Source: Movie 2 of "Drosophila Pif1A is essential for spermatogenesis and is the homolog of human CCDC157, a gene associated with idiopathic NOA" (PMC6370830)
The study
The authors made a CRISPR/Cas9 allele of the Drosophila gene Pif1A (Pif1A1, a 2 bp deletion causing a frame shift) and examined the stages of spermatogenesis in adult testes, including individualization, when 64 connected spermatids are each enclosed in their own membrane.

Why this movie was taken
It shows individualization complexes (ICs), structures built of actin cones, in a Pif1A1 mutant testis; Movie 1 is the wild-type counterpart. Testes of 3-day-old males were dissected in Schneider's medium and viewed live on a Nikon Eclipse 80i fluorescence microscope with a 20x objective. There is one greyscale panel, with no labels, clock or scale bar. The marker is not stated for this movie; an actin-GFP line is in the stock list, but its use here is unsure. The text gives acquisition at 29.97 frames per second; whether this is real time, and whether focus was held fixed, is unclear. The scale is not given.

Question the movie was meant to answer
How are the ICs arranged in the mutant testis, and do they change position during filming?

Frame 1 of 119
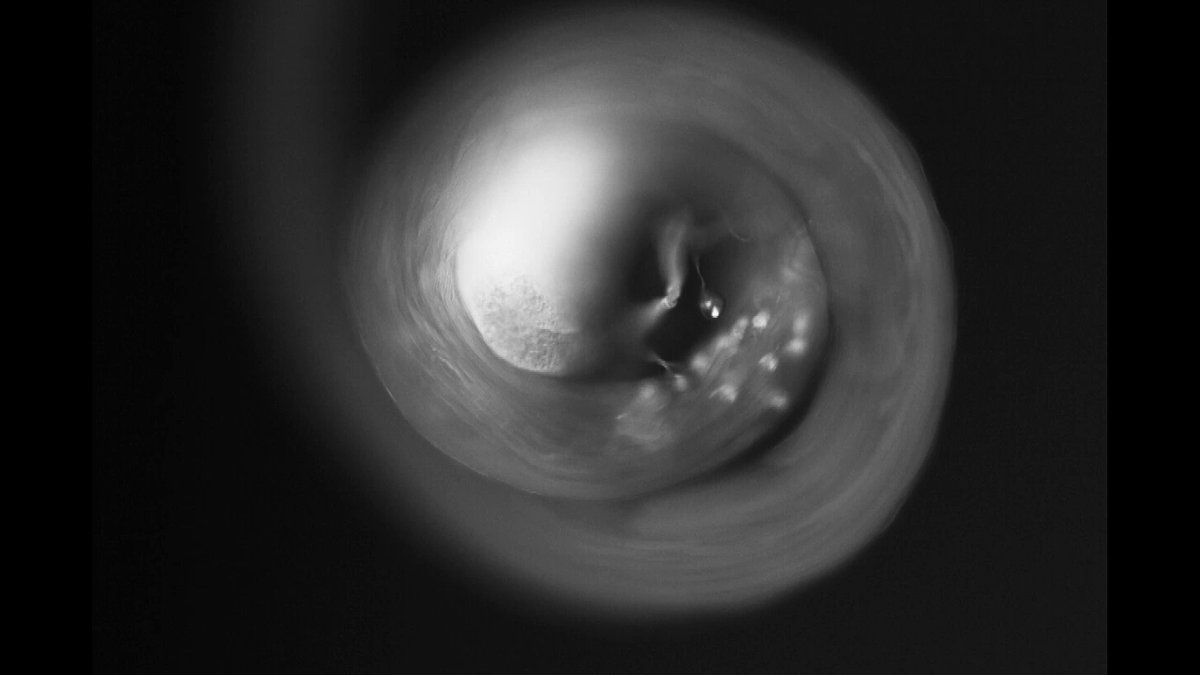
This is a whole adult testis, a coiled tube in which germ cells mature from the blind apical tip toward the base, where it joins the seminal vesicle. In normal spermatogenesis, each cyst of 64 spermatids elongates within two somatic cyst cells, with its nuclei toward the base. An actin cone assembles at each nucleus, and the 64 cones form an IC that travels down the tails, pushing out cytoplasm and organelles and wrapping each sperm in its own membrane. The cones normally advance together, over hours. The experiment asks whether losing Pif1A disturbs the arrangement or movement of these complexes.

In this mutant, germ cells have evidently reached elongation, since fine streaks follow the curve of the tube, as bundled spermatid tails would. About a dozen compact bright foci cluster in the inner coil, probably near the base. They could be ICs, but without a stated marker they could also be spermatid heads or cytoplasmic waste, and individual cones are not resolved. The intensely bright, grainy-surfaced body inside the coil is probably seminal vesicle or terminal epithelium, and its out-of-focus light limits what can be read beside it. One frame cannot show whether anything moves.

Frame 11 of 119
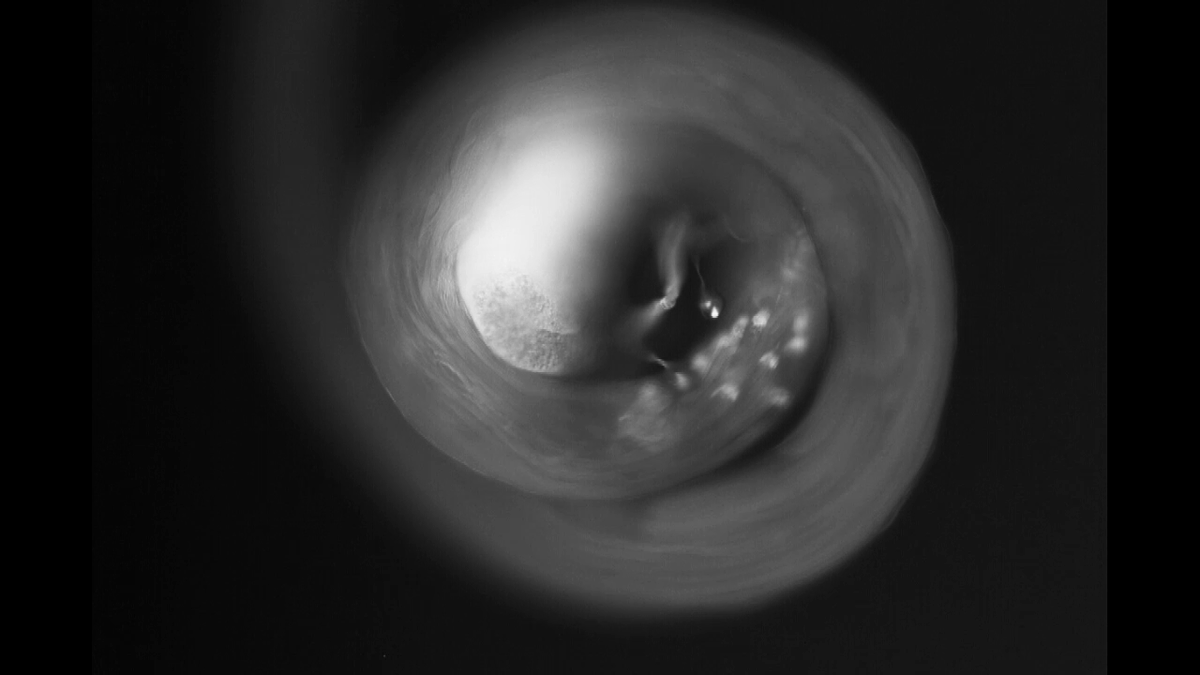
The tube's contents are sliding lengthwise inside the testis wall. In both coils the fine streaks, probably spermatid bundles, move the same way along the tube, from the outer coil round into the inner coil and toward the bright foci. By frame 11 they have advanced roughly 5% of the tube's width, while the outer margin, the droplet and the strands between the coils hardly move, so this is not drift of the whole organ.

The likely driver is the smooth-muscle sheath around the testis squeezing its contents along; the isolated testis is known to show strong peristalsis in Schneider's-type medium (PMC8689351). Nothing here reports muscle activity directly. If the inner end is basal, the flow runs toward the base.

The candidate ICs are carried a little in the same direction, by about a tenth of their own width, and keep their spacing. If filming was in real time, this took a third of a second, far too fast for normal cones, which advance only micrometres per minute. It is tissue transport and says nothing about cone progress.

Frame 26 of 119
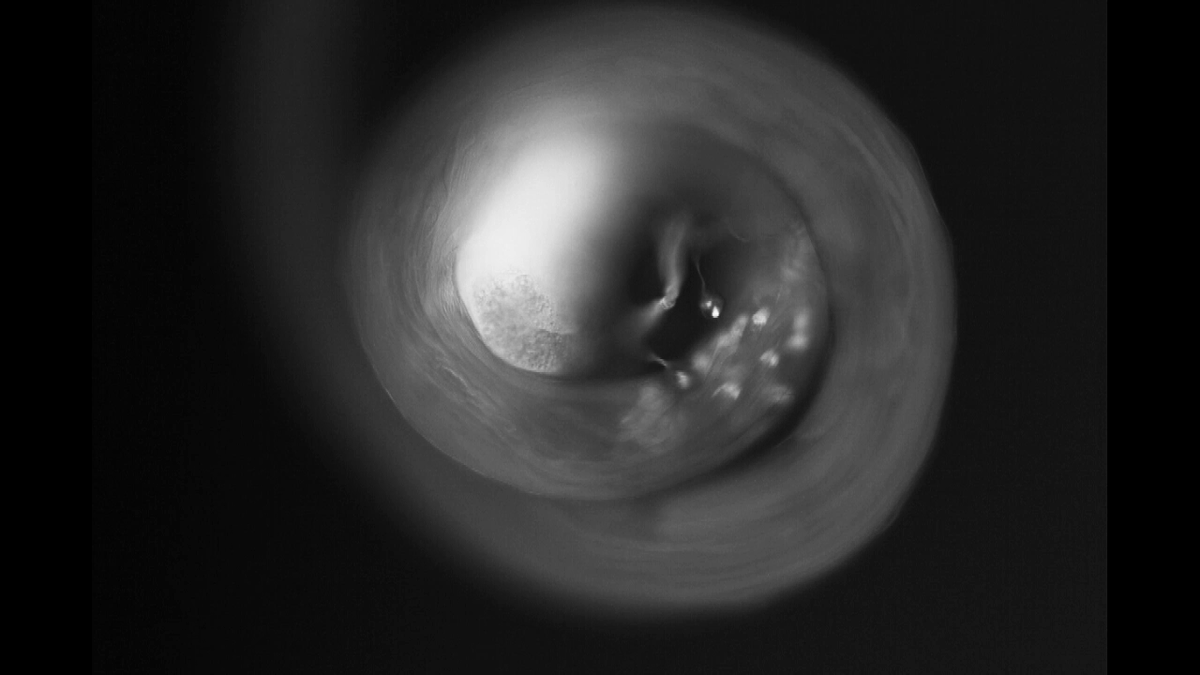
The tube's contents keep sliding lengthwise toward the inner coil, now slightly more slowly. From frame 11 to frame 26 the streaks beside the bright body and those across the outer coil move on by another 6 to 7% of the tube's width, all in the same direction, while the outer margin keeps nearly the same outline. A one-way slide in both coils fits sheath muscle pushing the packed cysts along, rather than a small cycle of contraction and relaxation at one spot, although the muscle itself is not visible.

The candidate ICs travel with the tissue by a smaller amount, a pixel or two or about a tenth of their width, and stay in the same loose group. The movement therefore fades toward the inner end of the tube. One focus near the outer edge of the coil softens into a tufted patch as it moves, probably because it tilts or shifts in depth.

If these foci are ICs, their scatter may simply reflect several cysts at different positions. Their shared displacement is passive carriage, so it cannot reveal whether their cones are stalled.

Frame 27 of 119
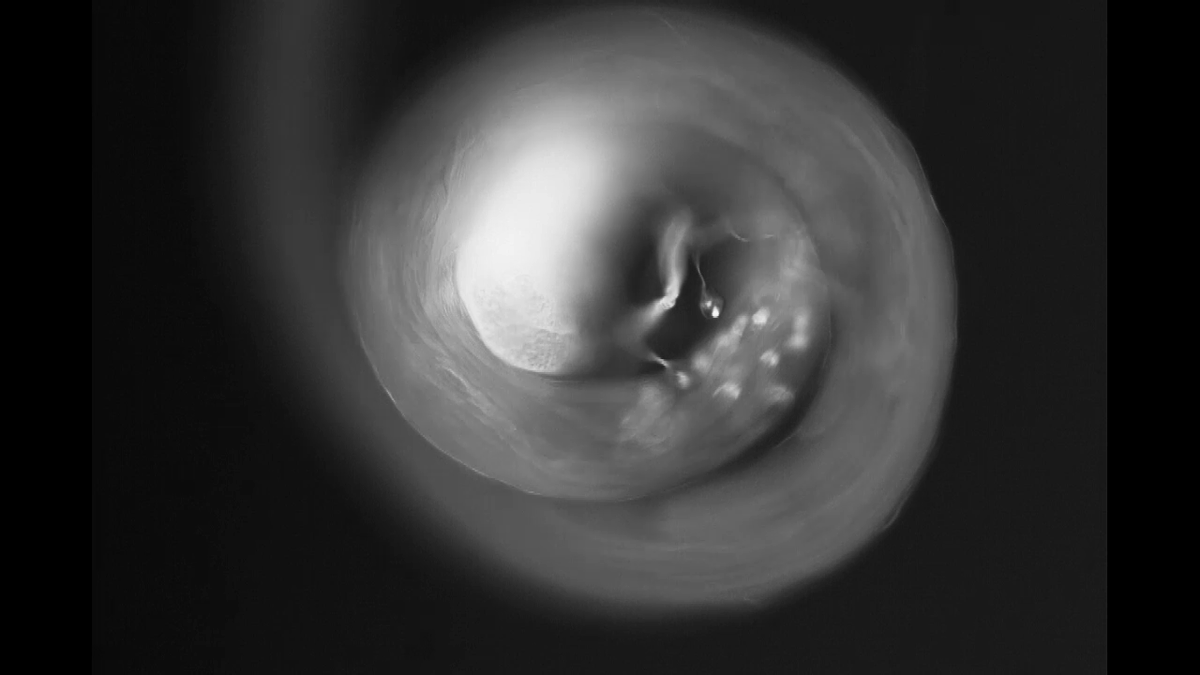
The mutant testis does not measurably move in this single frame; the candidate ICs and streaks shift by less than half a pixel. What changes is the light level. The organ and the surrounding medium brighten together, the image as a whole by about 30%, so this is a step in exposure or gain rather than a gain of marker in the cells.

The brighter setting explains the other differences. Fine strands between the coils and parts of the tube margin come up into view, while the grain of the already intense body fades because that area nears the top of the display range. The streaks in the outer coil lose fine texture for the moment, probably through image processing. Tissue squeezed by its sheath would be displaced, and here it is not.

The streaks lie where their sliding had already brought them, so the step neither reverses nor explains that movement. The foci keep their scattered arrangement, consistent with several ICs held in separate cysts, but cones within any one of them are not resolved.

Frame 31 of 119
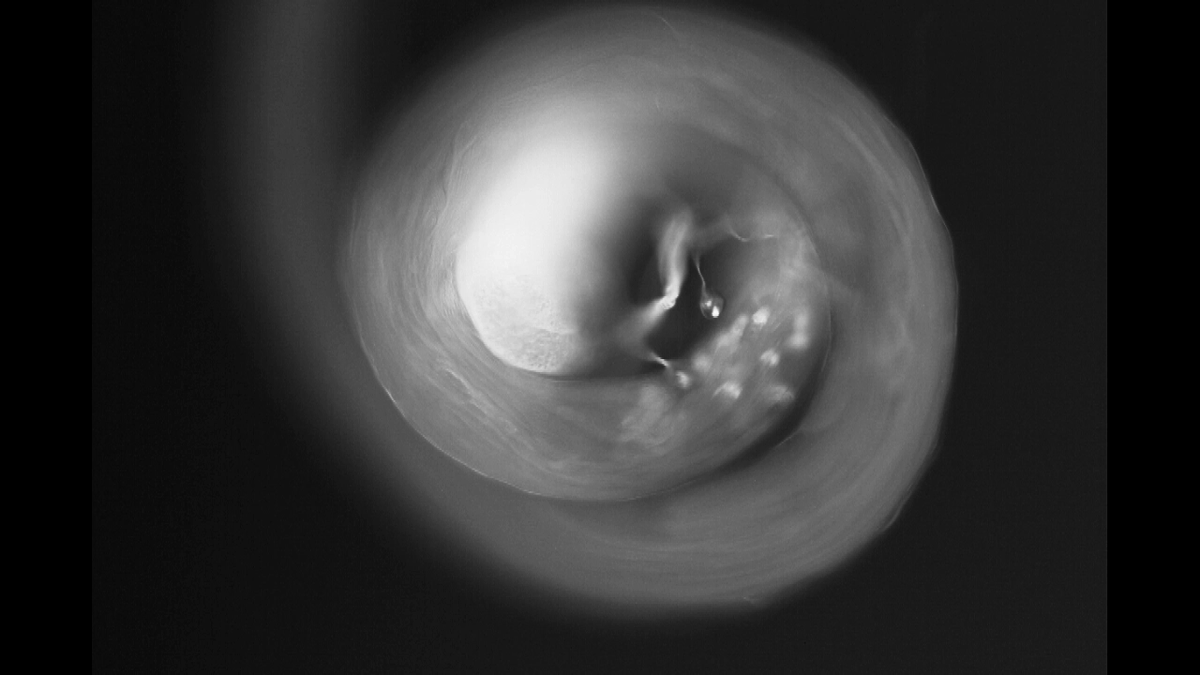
The tube's contents go on sliding lengthwise while the organ around them holds still. In these four frames the streaks advance about 3% of the tube's width in the outer coil and somewhat less beside the bright body, in the same direction as before. The strands bridging the gap between the coils, possibly tracheal branches or torn connective tissue, neither tighten nor slacken, and the small stalked droplet beside them does not swing. The movement is therefore inside the tube and is not transmitted to its outer attachments, so still tethers do not rule out a squeeze by the sheath.

The candidate ICs shift by less than a pixel and keep their spacing. The outer coil's fine texture returns after the change in exposure, whereas the bright body remains washed out.

With the detail back, the streaks run mainly along the tube in both coils. Sheath muscle wraps around the testis, so lengthwise streaks that slide along their own length fit elongated spermatid tails. Elongation therefore appears extensive without Pif1A, although individualization cannot be judged from this.

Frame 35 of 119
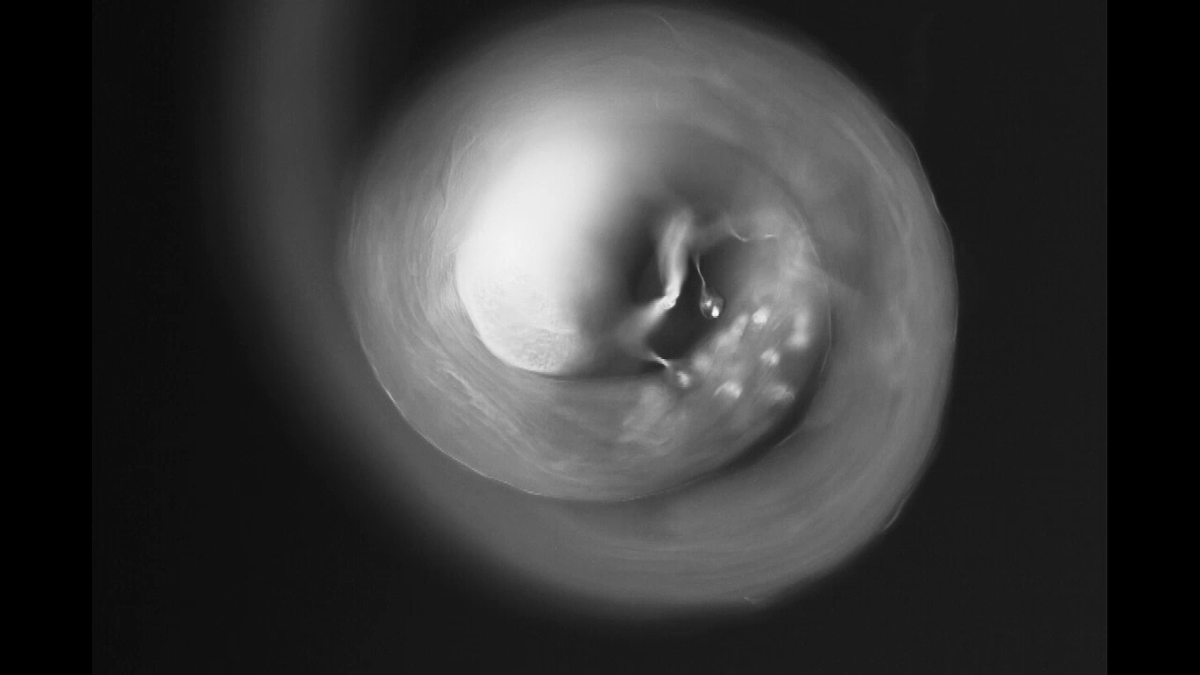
The tube's contents continue to slide along both coils, by roughly 1 to 2% of the tube's width over four frames. The streaks beside the bright body and those in the outer coil move together and in the direction they have followed from the start, so this is the same flow continuing rather than a new local deformation. The tube margin, the bridging strands and the stalked droplet barely move.

Contents moving in step through two turns of the tube, inside a nearly fixed outline, suggest pressure from the muscular sheath acting over a long stretch. A change of focus would not carry streaks the same way round the whole coil. The sheath itself is not visible, so the cause remains an inference.

The candidate ICs move by only about half a pixel in the same direction and keep their spacing and shapes. Four frames, about 0.13 seconds if real time, cannot distinguish stalled from advancing cones.

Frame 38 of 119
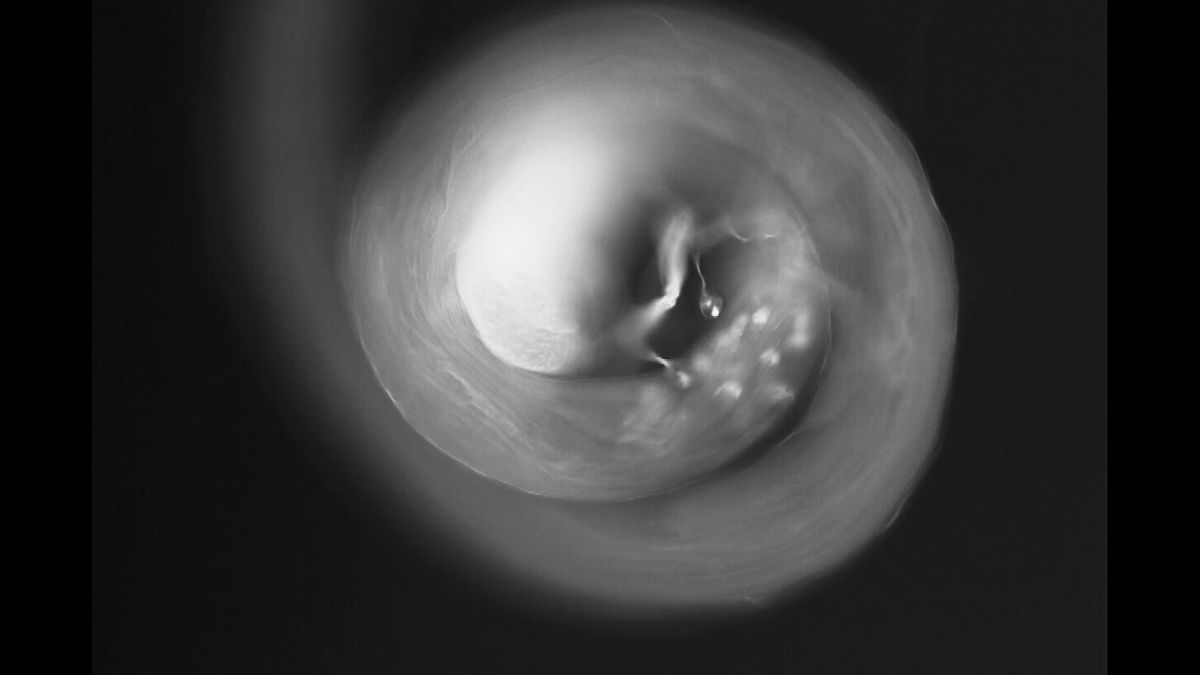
The tube's contents still creep in the same direction, by about 1% of the tube's width in three frames, and the candidate ICs do not measurably move. The short, bright lengthwise streaks beside the bright body keep their pattern as they shift, which fits bundles being carried bodily rather than reshaped. Both coils show it, so this remains the slow lengthwise flow seen before. The bridging strands and droplet stay in place and the foci keep their sharpness, so a focus change across the whole organ is unlikely.

Pressure from the sheath muscle remains the likeliest cause. Spermatid bundles moving under their own power would be expected to move independently of one another, whereas neighbouring streaks here move together.

The foci remain scattered with unchanged spacing. At about a tenth of a second if real time, that still says nothing about whether ICs advance without Pif1A.

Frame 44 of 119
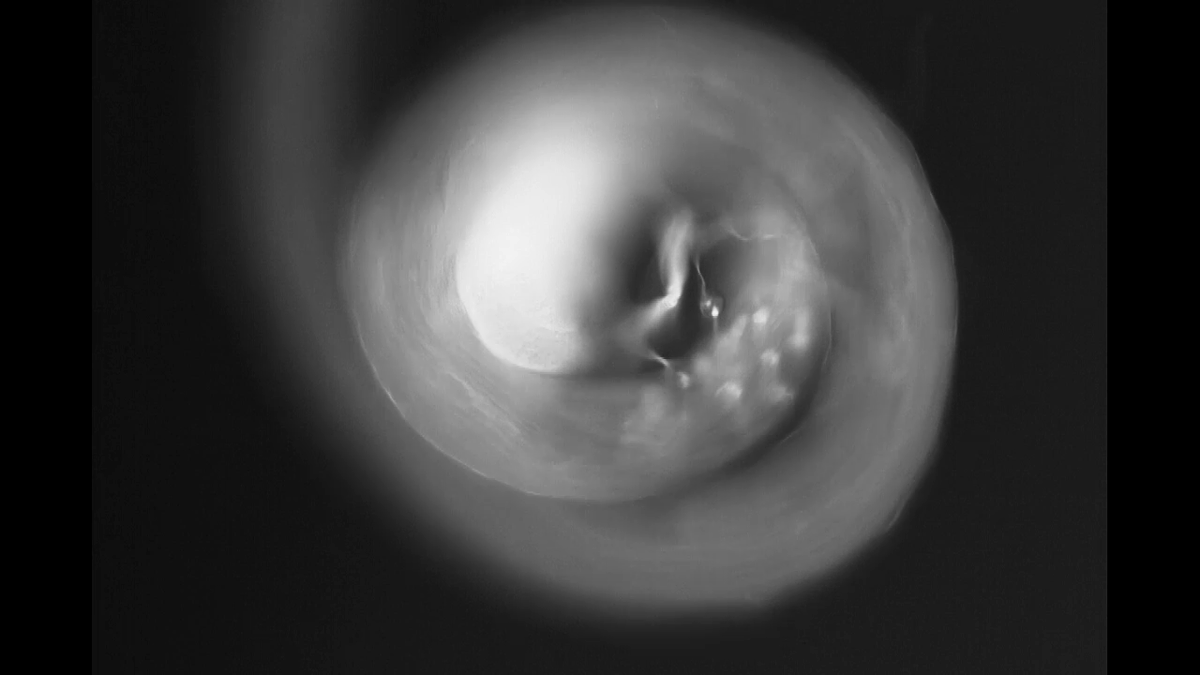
The tube's contents slide on by about another 3% of the tube's width in both coils, and the candidate ICs move with them by a pixel or less. The direction is unchanged, and the coils, bridging strands and droplet keep their positions. The flow therefore continues steadily through the two turns of tube in view, as expected if the sheath is pressing the packed cysts along.

In the last frame fine detail fades abruptly across the organ. The lengthwise spermatid streaks blur and the grain of the bright body smooths over, but overall brightness does not change and nothing jumps. This is a brief loss of image quality, probably from processing, and not an event in the tissue.

The foci still form a loose, scattered group, compatible with ICs in several cysts. Their nearly unchanged spacing over about 0.2 seconds, if real time, shows neither stalling nor normal advance.

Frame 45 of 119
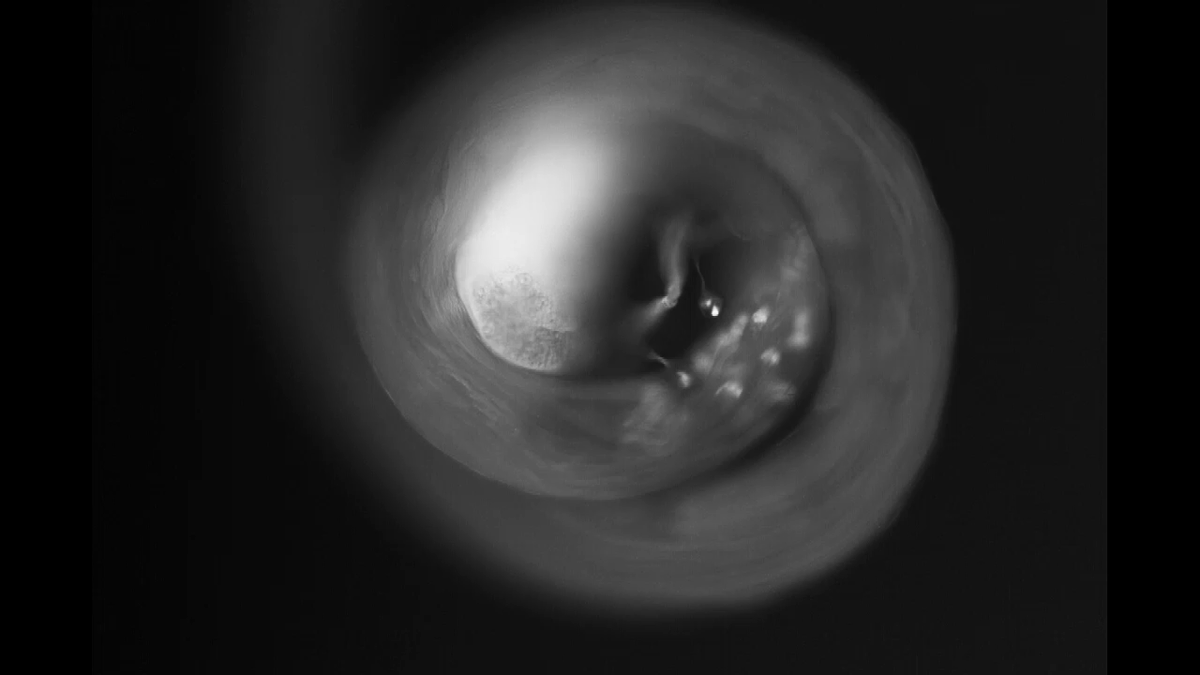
The mutant testis does not visibly move here. The spermatid tissue, tube walls and surrounding medium all darken together within one frame, while the coils, bridging strands, stalked droplet and candidate ICs keep their places. Bleaching or loss of a marker from the cells should be more gradual and would not darken the medium this way, so this is probably a step in exposure or image processing.

The bright body regains its grain in one sharply bounded patch, probably where its surface is in focus and no longer washed out. Rounded granules there would fit an epithelial surface or packed contents, but do not settle what the body is.

The candidate ICs now stand out better from the dimmer tissue as compact, unevenly shaped clumps among hazier patches. They remain scattered rather than gathered into one row, which fits complexes in separate cysts. Whether cones within any one IC are disorganised remains unresolved, and one frame cannot test their progress.

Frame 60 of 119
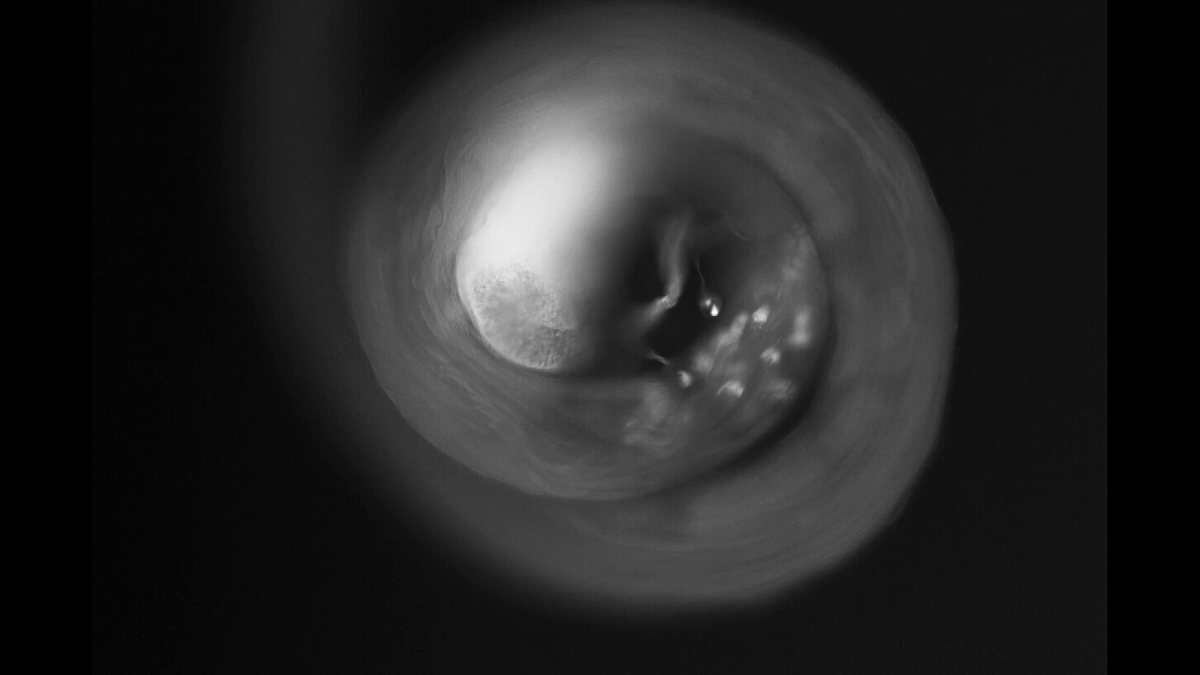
The tube's contents keep sliding along their lengthwise course toward the inner coil. Between frames 45 and 60 the streaks move on by about 6% of the tube's width in the outer coil and 3% beside the bright body. The bridging strands and stalked droplet move far less. Exposure is now steady, so this cannot be image detail returning. The flow slows toward the inner end, as if the contents were being packed against tissue there.

The candidate ICs are carried along by about another pixel. They have now moved a quarter to a half of their own width since the start, relative to the nearby droplet, yet their spacing has changed very little. The scatter is thus a stable arrangement that moves as a group.

If filming is real time, about two seconds have passed. At the micrometres-per-minute pace known for normal cones, even healthy ICs would have advanced only about a tenth of a micrometre, below what a 20x objective would normally reveal. The shift seen here is much larger and shared with the surrounding tissue, so it is not cone advance.

